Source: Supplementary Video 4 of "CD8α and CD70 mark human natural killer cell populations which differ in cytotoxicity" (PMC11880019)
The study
The authors culture NK cells from human blood in IL-2, sort them by the surface proteins CD8α and CD70, and compare how the sorted populations behave with cancer target cells.

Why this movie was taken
It is one of four time-lapse movies of NK cells mixed with 721.221 cells (a transformed human B cell line) in wells coated with a thin layer of Geltrex matrix. The file has no caption, so which sorted population it shows is not certain; by file order it may be CD8α-negative CD70-negative. Targets were loaded with calcein green, NK cells with calcein red-orange, and TO-PRO-3 in the medium fluoresces on binding DNA of dead cells. Display colours are not stated: green should be targets, blue is probably the NK cell and red probably TO-PRO-3. Single widefield panel, apparently over a transmitted-light image. Images were acquired every 3 min for up to 5 h; a clock starts at 0 min. The scale bar is probably 50 µm, as in the matching figure.

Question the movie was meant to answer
How does an NK cell interact with target cells over time, and do any targets die, when and how many?

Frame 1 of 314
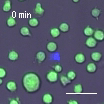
A single NK cell sits among roughly two dozen 721.221 B cells, and every target in view still appears alive. The targets retain calcein, which needs working esterases and an intact membrane, and none shows the probable TO-PRO-3 signal that would report dye reaching the DNA of a dead cell. Their calcein brightness varies, probably through uneven loading or cell size, so a dim cell is not necessarily a dying one. Several targets extend short protrusions or a tapered tail, as motile lymphoblastoid cells do, and one target about twice the usual diameter may be polyploid or multinucleate.

From other work, 721.221 cells lack most classical HLA class I, so they engage few inhibitory receptors and are readily attacked. An NK cell normally crawls, touches a target, forms a synapse and polarises its lytic granules there. Perforin and granzymes, or death-receptor ligands, then kill the target, and the NK cell may detach and kill again.

The experiment follows this sequence on Geltrex, asking how long contacts last and how many end in death. The NK cell lies very near two targets, but its blocky signal hides its true outline, so neither contact nor a synapse can be established yet.

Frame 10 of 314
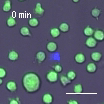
The NK cell and its targets are still at the starting moment: the clock reads 0 min throughout, so no biological time has passed. The first acquired image has simply been repeated across these movie frames. The unchanged position of the NK cell therefore does not mean that it has paused, arrested on a target or formed a stable synapse, and the fixed protrusions of the B cells do not mean that they are immotile.

The state of the system is the same as before: all targets in view keep their calcein, none shows the probable TO-PRO-3 signal, and the NK cell lies close to several targets without a demonstrable contact. This is the baseline for judging later killing. Because real images come 3 min apart, a crawling NK cell could shift noticeably between one time point and the next, and brief touches could be missed altogether.

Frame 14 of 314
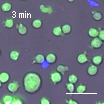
The NK cell is now motile and has reached two 721.221 cells, lodging in the gap between them with its signal overlapping both edges. If it is the same cell, it travelled about 20 µm in 3 min, a plausible crawling speed for an activated lymphocyte. One of these targets, probably the cell that lay just beside it at 0 min, has shifted nearly as far, so it may have crawled there itself or been pulled along by the NK cell. Contact is now likely, but a single time point cannot separate a synapse from a passing touch.

Both targets keep their calcein and show no probable TO-PRO-3 signal, so neither has been visibly lysed. A dim, lobed target nearby cannot be confidently matched to one cell at 0 min, so its dimness is not evidence of killing.

The B cells are motile too: several have rounded up or moved their protrusions to another side. A second, elongated NK cell has entered at the edge of the field, so later deaths may have more than one possible killer.

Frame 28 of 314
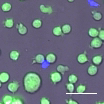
The NK cell and its targets are still at the 3-min time point: every cell has kept exactly the same outline, protrusions and position, which living, crawling lymphocytes would not do over a real 3-min step. The clock is no longer shown in the latest frame, but the cells are unchanged, so the same acquired image is probably still being held.

The NK cell's place between its two targets therefore remains one observation of likely contact, not evidence of a lasting conjugate. Both targets retain calcein and lack the probable TO-PRO-3 signal, as do all the others in view. The next real image will be more informative. If the NK cell stays against the same target, that would favour firm adhesion and perhaps a synapse, whereas moving on would suggest a brief, scanning touch.

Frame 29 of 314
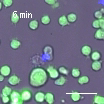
The NK cell has probably killed at least one of the two targets it touched. A flattened, ragged, granular ghost with no calcein now lies beside it, as expected if a target's membrane failed and its cytoplasm escaped. On its other side is a rounded cell with almost no calcein, probably the second target leaking dye, although part of that outline could be the NK cell's own body. Neither bright partner from 3 min remains there, but cell identities across the gap are inferred.

Loss within one 3-min step fits perforin from lytic granules; death-receptor killing usually takes much longer. No clear probable TO-PRO-3 signal accompanies it; perhaps calcein escaped before enough dye bound DNA.

The NK cell stayed close to the corpses, so its contact now looks productive. It moved only about 5 µm relative to a probably fixed speck in this step, against about 20 µm in the step before, as if it stopped crawling once it had engaged its targets. The whole field shifted in this step, so the distances are taken from that speck.

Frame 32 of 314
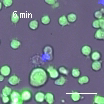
The NK cell and its targets are still at the 6-min time point. The clock has not advanced and no cell has changed outline or position, so the NK cell's stillness is not evidence of a prolonged synapse, and the ghost's stable shape says nothing about how fast a lysed target breaks down.

The evidence for killing is therefore unchanged, and it is uneven. The ragged, calcein-free remnant beside the NK cell is convincing as a lysed target. The pale cell on its other side is less certain: its smooth edge runs on beneath the NK signal as one elongated outline, so it could be a second target that has lost its calcein but kept its shape, or largely the NK cell's own body. One kill is probable and a second is only possible.

Neither shows clear probable TO-PRO-3 signal. The next real image can test this: a dying target should take up the dye or swell, whereas an NK body should move with its label.

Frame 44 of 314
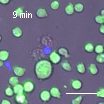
The NK cell has very probably killed a second target. The smooth, pale cell pressed against it at 6 min is now a flattened, granular ghost without calcein, with a faint balloon of membrane beside it. This settles the earlier doubt: that outline was mostly a target, not the NK cell's own body. Losing calcein first, then collapsing and ballooning within about 3 min, fits perforin pores letting in water and ions. Both ghosts now carry a weak tint, probably TO-PRO-3 beginning to bind their DNA, so dye staining lags behind calcein loss.

The NK cell keeps its label, so it has outlived both kills, and it stays between the corpses. A bright target has moved about 15 µm toward it relative to the giant cell and the fixed speck, and now appears to touch it. That target may have crawled there or been pulled; its calcein is intact.

Another elongated NK cell has appeared among distant targets, too far away to explain these deaths at this moment.

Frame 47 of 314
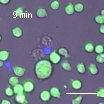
The NK cell and its targets are still at the 9-min time point. No outline or position has changed, so the NK cell's place between its two victims shows neither a lasting synapse nor a failure to detach, and the unchanged weak tint of the ghosts says nothing about how fast TO-PRO-3 is binding their DNA.

The count stays at two probable kills. The third target, still full of calcein, is drawn to a point on the side facing the NK cell. This could be membrane tethered and pulled at an adhesive contact, or simply one of the protrusions that untouched B cells also make. The dim, tailed target just beyond it keeps some calcein, so it is not demonstrably dying.

If the third target loses calcein while touching the NK cell, that would favour serial killing, with lytic granules left after two hits. If it separates with its dye intact, the touch was probably harmless.

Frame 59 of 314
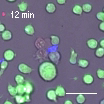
The NK cell is probably making its third kill. A target pressed against it has lost most of its calcein but keeps a smooth, rounded outline, the same pale stage the second victim passed through before collapsing. It is most likely the bright target that touched the NK cell at 9 min, although a swap with its dim neighbour cannot be excluded. Membrane permeabilisation within 3 min again suggests perforin, with lytic granules left after two hits.

The NK cell has barely moved relative to the fixed speck but has widened, and its other side now meets a fourth target that retains moderate calcein. That target probably crawled or was drawn in. The upper corpse has been displaced about 20 µm, perhaps pushed aside, so it is only loosely held.

Both ghosts and the attached balloon carry a stronger tint, supporting delayed TO-PRO-3 staining. A small, bright TO-PRO-3-like body at the far edge probably entered with field shift, so it is not a countable kill.

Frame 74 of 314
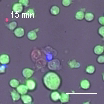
The NK cell has very probably killed a fourth target and finished its third kill, making four within 15 min. The target that met its other side at 12 min with moderate calcein is now a dye-free ghost with ballooned membrane, so it passed from intact to lysed within one 3-min step. The third victim has gone from pale and smooth to granular, with a thin membrane bulge around it. Such rapid repeats fit perforin delivered from a shared granule store, probably split between successive synapses, though no granules are visible here.

The two older corpses stain more strongly for probable TO-PRO-3, while the new ones show little, again placing DNA staining several minutes after calcein loss.

The NK cell has rounded up, keeps its label and sits among all four corpses, which have moved with it by roughly 10 µm relative to the fixed speck. They probably adhere to one another. The giant cell keeps its calcein, as does the target beside the second NK cell, so proximity alone has not meant death.

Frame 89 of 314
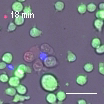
The NK cell has made no visible new kill in this 3-min step, so its count stays at four probable kills. It still carries its label and has shifted about 10 µm relative to the fixed speck, into space opened as the most strongly stained corpse moved about 6 µm away from the newer ghost with the balloon. The other older corpse stayed against the larger pale victim, so the corpses may still adhere, but only loosely. No calcein-filled target clearly touches the NK cell, so the pause may reflect lack of contact rather than exhausted granules.

The corpses continue to break down. One older corpse has a rounded, tinted core and a fainter tinted balloon beside it, probably swollen membrane holding nucleic acid to which TO-PRO-3 can bind. One newer ghost now has a faint tint, again fitting delayed staining.

The second NK cell has moved off the target it overlapped and lies elongated between neighbours that retain calcein, so that contact has not visibly caused lysis. A pale lobe beside two overlapping bright targets could be a protrusion or a leaking cell.

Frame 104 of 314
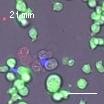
The first NK cell has added no clear kill, so its count stays at four. It has stretched from a rounded form into an elongated one between the two newer corpses, shifting only about 5 µm relative to the fixed speck. It may be crawling over dead membrane or still be partly attached; either way, it touches no calcein-filled target, so spare killing capacity remains untested.

One older corpse has drifted about 12 µm away and turned, and probable TO-PRO-3 signal is now broader across its body, consistent with continued dye entry into a dead cell.

The second NK cell has moved about 9 µm and now bridges several targets, all retaining calcein. The pale lobe there has disappeared without leaving a ghost, favouring a retracted protrusion over leakage. A separate target beyond the corpses now has a compact body beside a dim lobe. This could be blebbing after an earlier hit or simply a broad protrusion, so it is not yet a death.

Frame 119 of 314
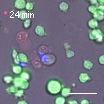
The first NK cell makes no clear new kill, so its count stays at four. It remains among its dead targets, moving only about 5 µm relative to the fixed speck, but its label now curves across the larger pale ghost. It is probably crawling over or under that corpse, or still adhering to it. It touches no clearly calcein-filled target, so exhaustion still cannot be inferred.

The smaller newer ghost and its balloon now carry more of the probable TO-PRO-3 tint, while the larger one stays almost unstained, so dye entry or DNA access differs between corpses. An older corpse moved about 16 µm away; being dead, it must have drifted or been pushed.

The second NK cell, if the same one, travelled about 13 µm and now lies between two targets. One has moderate, patchy calcein and a sharp edge, but neighbours rearranged, so early leakage cannot be separated from a naturally dimmer cell. The lobed target beyond the corpses has stretched yet keeps calcein, and is not demonstrably dying.

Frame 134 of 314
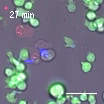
The second NK cell is crawling rather than killing: it has stretched out and moved about 11 µm relative to the fixed speck, leaving the bright B cells it lay among. It now spans from a target with moderate calcein, probably its earlier neighbour, to an older corpse. That target has a flattened edge near the NK cell, perhaps from adhesion, but keeps its dye, so there is no visible lysis.

The first NK cell's count stays at four probable kills. Its label has barely moved, by about 2 µm, and overlaps part of the large pale outline. That outline is still smooth and sharp-edged, about 18 µm across as at 18 to 24 min, and at 18 and 21 min the label lay beside it. It is therefore a dye-free dead target that the NK cell is crawling over or under. It still lacks clear TO-PRO-3 signal, although its neighbours stain, so its DNA is probably poorly reached.

The farthest corpse's tinted balloon has swung around its core, so it remains tethered as dead membrane. The lobed target has become ragged but keeps calcein, which fits active protrusion or early injury.

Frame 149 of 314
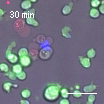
The first NK cell makes no clear new kill, and its count stays at four probable kills. Its label has moved about 3 to 5 µm relative to a stained piece of fixed debris and now lies between the paired ghost and balloon and the large pale cell, overlapping only that cell's edge. As the label slides off it, the pale cell shows a complete, rounded outline of its own, as expected of a separate, dye-free dead target. Its lack of clear TO-PRO-3 signal may mean limited membrane damage or poor access to DNA.

The second NK cell's label has gone from beside the corpse. It may have joined the first cell's irregular patch, roughly 25–30 µm away, or left focus; the two cannot now be told apart. The target it probably touched has rounded up and keeps calcein, so that contact has not been visibly lethal. The lobed target has curled but also keeps calcein, favouring motility over injury. Among the corpses, tinted balloons persist beside their cores, consistent with swollen dead membrane.

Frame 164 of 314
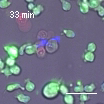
The NK signal has spread into two patches on either side of the pale dead cell, with no clear new kill, so the count stays at four probable kills. Together they span about 38 µm with a near-gap between them. That is long for one crawling lymphocyte, so two NK cells are probably separating after the second joined the first by 30 min, although one stretched cell is possible.

One end of the signal now reaches the narrow edge of a calcein-filled target, the first likely fresh contact in several time points. That target has only moderate calcein, but its neighbours rearranged and it cannot be matched to one earlier cell, so dye leakage is unproven. Losing its dye next would show that killing capacity remains.

The nearby TO-PRO-3-stained corpse shifted about 14 µm relative to the fixed speck, probably pushed or pulled by its neighbours. The curled target has straightened and keeps calcein, as expected of a motile, uninjured cell.

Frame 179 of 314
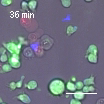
A fifth target has very probably been killed, showing that killing capacity remains after the pause. The calcein-filled cell that touched the NK signal at 33 min has, within one 3-min step, become a rounded, granular cell with almost no calcein and small blebs along its edge. Such fast leakage again suggests perforin pores. Clear TO-PRO-3 signal is still missing, repeating the lag seen in earlier victims.

The NK signal is now two well-separated patches, supporting two cells rather than one stretched cell. One remains against the new victim and is the likely killer. The other lies beyond the corpses, probably having left them at about 10 µm/min, fast but possible for a lymphocyte, unless it is a new arrival. Because the pair had mixed, this kill cannot be credited to the original NK cell.

The pale corpse has widened from about 18 µm at 27 min to about 25 µm, around a granular centre without clear TO-PRO-3 signal. This fits swelling or spreading of a dead cell rather than collapse. The bright neighbouring targets keep their calcein. Another calcein-free, granular cell, cut off by the edge of the field, also looks dead; neither its death nor a killer was seen, so it is not counted.

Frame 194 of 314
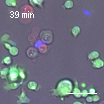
The fifth victim is completing its death, and no new kill is visible, so the count stays at five probable kills. It has lost its last patch of calcein and looks rounder and larger, now about 19 µm across, with coarse granules and one faint bleb. This fits water entering through a failed membrane and supports the call made at 36 min. It still lacks clear TO-PRO-3 signal, whereas the older corpse beside the NK cell now stains more strongly, so DNA staining lags here too.

The likely killer has moved roughly 10 µm and wedged itself between the pale corpse and that stained one. One end still meets the edge of the fifth victim, so it has not visibly detached there, though an active synapse cannot be told from simple adhesion. It touches no calcein-filled target.

The other NK cell is elongated and about 34 µm farther away, at roughly 11 µm/min if it is the same cell. This makes the fast departure suggested at 36 min more plausible. The bright targets beside the corpses have rearranged and moved away, calcein intact, and the giant cell now has a ruffled edge, probably a spreading protrusion or an overlapping neighbour.

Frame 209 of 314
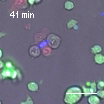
The likely killer makes no new kill, so the count stays at five probable kills. It forms a spindle with narrow ends reaching the fifth victim on one side and the pale corpse on the other, while its middle has moved only a few micrometres. The contact with the fifth victim seen at 39 min has therefore persisted after that target lost its dye. The NK cell may be tethered by adhesion or simply squeezing between corpses. It touches no calcein-filled target, so the pause again says nothing about its remaining granules.

The fifth victim still lacks clear TO-PRO-3 signal, whereas the stained corpse now shows it more evenly. A small stained body near the older corpses is probably a fragment or drifting debris, not a countable death.

The other NK cell has travelled at least 15 µm and is leaving the field. A lone target moved about 17 µm and is now irregular with a small lobe, calcein retained, which fits crawling with a tail. The giant cell's ruffle has gone without dye loss.

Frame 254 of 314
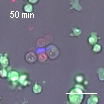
The remaining NK cell makes no clear new kill over these 9 min, so the count stays at five probable kills. It is still wedged among its victims. Its narrow end toward the smaller pale corpse has drawn in but still meets that corpse's edge, while a thin extension now reaches over the larger one. It and the nearest corpses have shifted in the same general direction, by roughly 11 µm for the NK cell and 13–18 µm for the corpses relative to fixed debris. Dead cells cannot crawl, so the NK cell is probably pulling on corpses still stuck to it, although neighbours or drift could move the whole group.

The larger pale corpse has changed from angular to round without growing, staying about 20–21 µm across, so tension from its neighbours has probably eased rather than new swelling begun. A faint tinted balloon beside the smaller one persists from 47 min. Both pale bodies still lack strong TO-PRO-3 signal.

Bright targets briefly came up against the smaller corpse at 47 min, then separated with calcein intact. The corpse lay between them and the NK cell, so this was not a demonstrated NK contact. Continued quiescence could reflect corpse tethering, missed encounters or reduced granule stores.

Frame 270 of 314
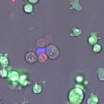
The NK cell and its targets are almost certainly still at the 50-min time point. The clock is no longer displayed, but every cell keeps exactly the same outline and position, including the motile B cells' fine protrusions. The NK cell's stillness is therefore not evidence of a lasting hold on its victims, and its thin extension over the larger pale corpse remains a single observation.

The count stays at five probable kills. The NK cell retains its label among dead bodies that stain unequally for probable TO-PRO-3, from clear signal to almost none, and it touches no calcein-filled target. The giant cell, now seen without the scale bar across it, has a complete outline and strong calcein, so it remains unlysed. A later image showing the NK cell moving away from these corpses would argue against firm tethering, while a fresh contact with an intact target would test its remaining killing capacity.

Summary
NK cells find 721.221 cells by crawling, and fast killing probably depends on perforin released at contact. At 0 min every target kept its calcein. By 3 min one NK cell had crawled about 20 µm to lie between two targets. One was a calcein-free ghost at 6 min, when the second had lost most of its dye; that second cell had collapsed by 9 min. A third target leaked by 12 min and a fourth was lysed by 15 min, so one NK cell very probably made four kills. Several corpses swelled or ballooned, and they later took up probable TO-PRO-3 to very different degrees.

From 18 to 30 min there was no clear kill, and the NK cell rarely met an intact target. A second NK cell crawled among bright targets without visible killing and probably joined the first. After a contact at 33 min, a fifth target had lost its calcein by 36 min. One NK cell then stayed among the corpses to 50 min, the last image in the file, while another probably left.

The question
Partly answered. Targets do die: five are probable, by 6, 6–9, 12, 15 and 36 min, each losing calcein within about one or two 3-min steps of likely contact. Frames 14–74 show contact followed by four serial kills, and frames 164–194 show the fifth. The first NK cell stayed close to its victims rather than leaving after each hit, and most distant targets remained intact. In other work, IL-2-activated NK cells killed on average two of these same targets in 4 h and four in 16 h (PMC1828617), so four in 15 min is unusually fast for one cell. At least two companion movies also show NK cells gathering several calcein-free corpses.

Synapses and granules are not visible, and 3-min gaps and field shifts blur cell identity. The fifth kill cannot be assigned to a particular NK cell, and a dead cell cut by the field edge at 36 min is not counted. The movie ends at 50 min although acquisition ran up to 5 h. With the sorted population uncertain and few cells in view, it cannot compare populations.

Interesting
1. Calcein loss precedes strong TO-PRO-3 staining. The first two corpses grow steadily brighter for 30 min or more, while the large pale corpse stays at background for about 35 min. Loss of dye before dead-cell staining was also seen in another NK movie (PMC6122987). Membrane damage, DNA access or DNA degradation may differ between victims. The difference is fairly secure, because neighbours in the same images diverge, so display scaling alone cannot explain it; its cause is a guess, and focus could contribute. Test with faster imaging, a second DNA dye and detergent at the end.

2. Tinted balloons stay attached to stained cores. They may be swollen membrane containing nucleic acid released from the cell. The balloons are clear, their contents are a guess. Test with membrane, histone and RNA labels, and with caspase or granzyme inhibitors.

3. Four rapid kills were followed by a pause among corpses, while the second NK cell touched targets without visible effect. The pause could reflect tethering by corpses, missed encounters or granule depletion; serial killing does lower perforin and granzyme B in IL-2-activated NK cells, though never to zero (PMC1828617). The second cell may simply be less lytic. Moderately sure of the pattern, but based on two cells. Test with a degranulation reporter, target calcium imaging, and fresh targets supplied to tracked NK cells.

